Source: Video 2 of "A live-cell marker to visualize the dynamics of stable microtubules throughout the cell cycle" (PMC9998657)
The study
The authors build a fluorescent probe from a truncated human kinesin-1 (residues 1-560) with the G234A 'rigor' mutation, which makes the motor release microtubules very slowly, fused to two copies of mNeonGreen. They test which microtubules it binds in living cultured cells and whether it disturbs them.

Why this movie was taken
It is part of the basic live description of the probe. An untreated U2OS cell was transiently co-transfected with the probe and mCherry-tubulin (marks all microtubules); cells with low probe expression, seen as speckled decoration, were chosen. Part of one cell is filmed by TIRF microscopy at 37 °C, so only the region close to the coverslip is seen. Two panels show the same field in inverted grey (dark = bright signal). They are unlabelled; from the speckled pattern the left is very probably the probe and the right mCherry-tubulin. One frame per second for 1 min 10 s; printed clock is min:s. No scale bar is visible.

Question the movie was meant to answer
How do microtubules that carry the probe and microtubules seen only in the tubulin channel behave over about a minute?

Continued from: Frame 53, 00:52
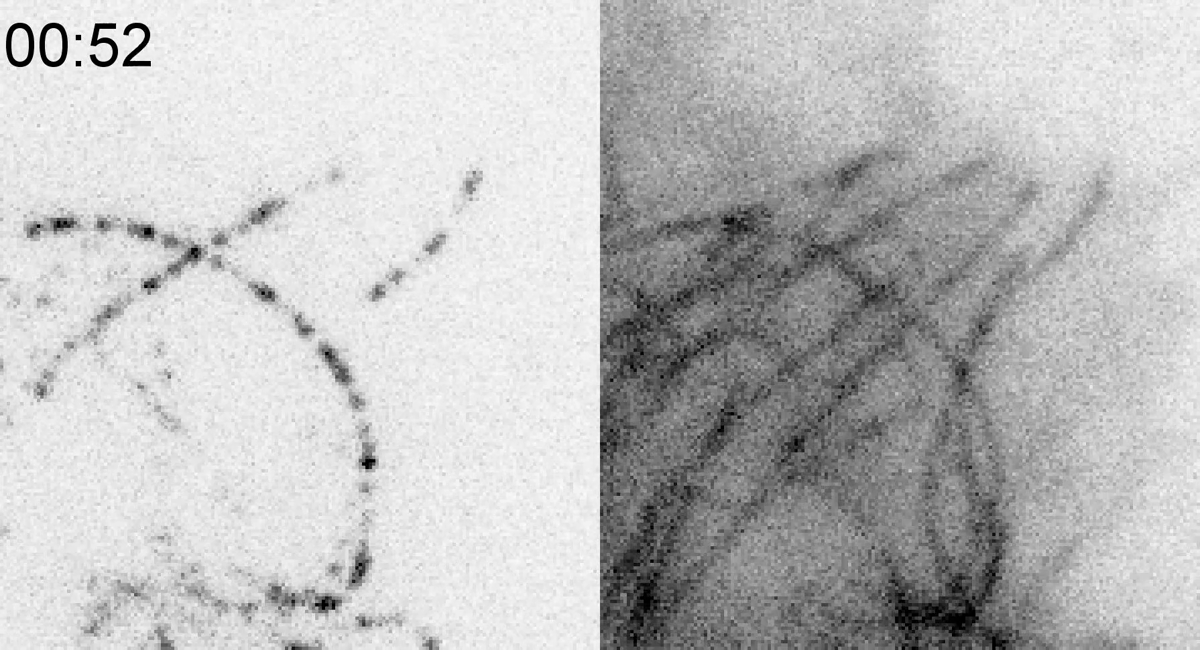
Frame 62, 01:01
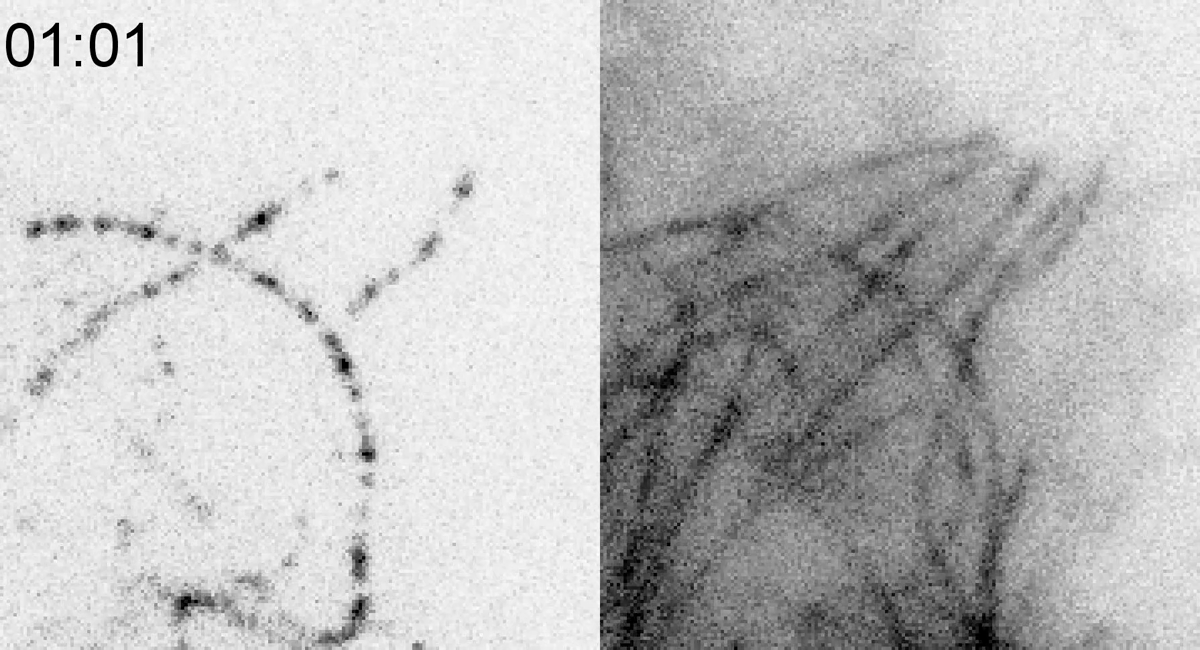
Several undecorated microtubules near the cell edge keep growing. In mCherry-tubulin, the uppermost tip advances outward fairly steadily through the nine seconds, consistent with plus-end growth, and the tip two below gains a little. The undecorated filament beside the short decorated microtubule lengthens from about 54 s and runs alongside it toward the edge by 61 s, acquiring no visible probe as it does; newly added lattice next to a decorated one is thus not immediately marked. Lower down, another projects from the basal bundle by 56 s and then barely advances, so entry into the TIRF layer or bending away from the bundle is as likely as growth. The lower edge filament is visible again at 54-55 s, so its fading at 52 s was probably a height change.

The long probe-carrying microtubule is mostly still until 58 s. Then, within about two seconds, its lower corner shifts downward and the limb above it straightens, while the arc's speckles hardly slide. Force therefore probably acts locally on the lower arm. The short decorated stretch keeps its outer end, and its probe reaches slightly farther inward along existing tubulin, suggesting new binding or better focus rather than growth.

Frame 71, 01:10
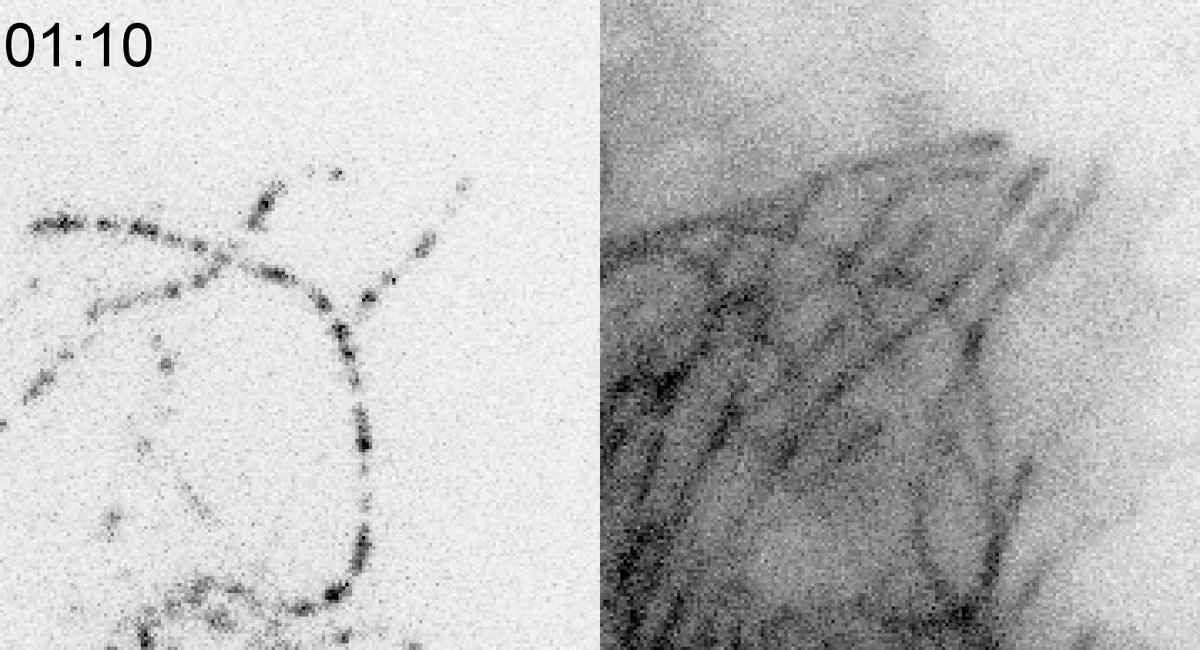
An undecorated microtubule shows fresh turnover while forces keep reshaping both probe-carrying ones without visibly severing them. In mCherry-tubulin, a filament without probe, passing between the crossing microtubule and the cell edge, extends rapidly outward from 61 s, reaches the edge network by about 66 s, and has lost much of that length by 70 s. That fits growth then catastrophe, though dimming of its thin end could contribute. The uppermost tip gains slightly, other tips mostly hold, and a faint filament appears beyond the basal bundle.

The long decorated microtubule's lower corner lifts between 62 and 64 s, matched by a curved filament in mCherry-tubulin. Speckles on its outer limb then move up while those beyond the arc shift slightly outward, sharpening the shoulder by 68 s before it eases. This fits elastic buckling of one lattice with motors still bound. The crossing microtubule bends into an S near the crossing from 65 s, its outer end nearly fixed; its inner gap refills by 68 s. The short decorated stretch keeps its length, but its outermost speckle fades, perhaps through bleaching, height change or motor release.

Over 70 s, decorated microtubules mostly move and bend while several undecorated ones grow or shrink. That supports probe association with stable microtubules, but cannot distinguish preference from stabilization.

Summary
Near the edge of this U2OS cell, a sparse rigor kinesin-1 probe marks a few microtubules within a denser mCherry-tubulin network. From 00:00 it decorates a long bent microtubule, one crossing it, and a short stretch nearer the edge; more speckled stretches come into view beyond the long one's lower arm from about 00:09 and 00:24. The bound motors act as marks on the lattice: speckles keep their order while the long microtubule slides inward (about 00:10–00:22), back outward as it folds and springs open (00:22–00:25), inward again by about two speckle spacings (00:25–00:35), and buckles again from 01:02. These movements fit an elastic polymer under forces that change direction within seconds, probably from motors or actomyosin, neither of which is labelled.

Several microtubules without visible probe remodel at their ends. One tip near the edge retracts between 00:12 and 00:14, others shorten progressively at 00:39–00:43, and tips advance again by 00:52 and 01:01. One filament extends alongside the short decorated stretch (about 00:46–01:01) without acquiring visible probe; another extends and then retreats between 01:01 and 01:10. These fit dynamic instability. Abrupt appearances or losses are less certain because TIRF sees only the coverslip region. The short decorated stretch drifts slowly inward throughout, by about a fifth of its length in total, while roughly keeping that length.

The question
The movie answers this partly. Probe-carrying microtubules persist, bend and slide, with no clear end growth or shortening, while several microtubules seen only with mCherry-tubulin grow or shrink. The clearest frames are 00:38–00:43, where undecorated tips near the edge retreat stepwise while the short decorated stretch keeps its ends, and 00:43–00:52, where growth resumes. The contrast is not absolute, since some undecorated tips held still (00:28–00:32). Only about three decorated microtubules are followed clearly, some of their true ends are hidden, and 70 s is short. The movie supports association with stable microtubules; it cannot separate preference from stabilization by the probe. Both are plausible from other work: walking kinesin-1 prefers stable, modified microtubules in COS cells (PMC2749942), and binding to a rigor-kinesin surface stabilizes GDP microtubules in vitro (PMC3921467).

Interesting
1. The long microtubule slides lengthwise in steps, fastest at 00:26–00:27 and nearly as fast at 00:29–00:30, reverses direction, and slips past the crossing one. Opposing motors may be moving even stable microtubules. I am confident of the sliding and its reversal but not of the source. Photobleached marks on tubulin, with dynein, kinesin or myosin inhibition, would test it.

2. The short decorated stretch drifts slowly inward together with its tubulin tip (00:00 to 01:10). Retrograde actin flow could carry it, and so could cell-edge retraction. Pure stage drift is less likely, because the outer end of the crossing microtubule moves inward and then back, with a smaller net shift. My confidence in the cause is low. Imaging actin and fixed adhesions alongside would separate these.

3. The probe may occupy only part of a microtubule: at 00:43 tubulin continues inward beyond the short decorated stretch. Lattice state or modification could vary along one filament, or binding may be patchy by chance at low expression. Later cryo-electron tomography found that microtubules marked by a rigor kinesin-1 probe mostly have an expanded lattice (PMC11471893), but this movie does not report lattice spacing. My confidence is moderate, because neighbours overlap. Staining the same cell for acetylated and detyrosinated tubulin after imaging, and comparing expression levels, would test it.

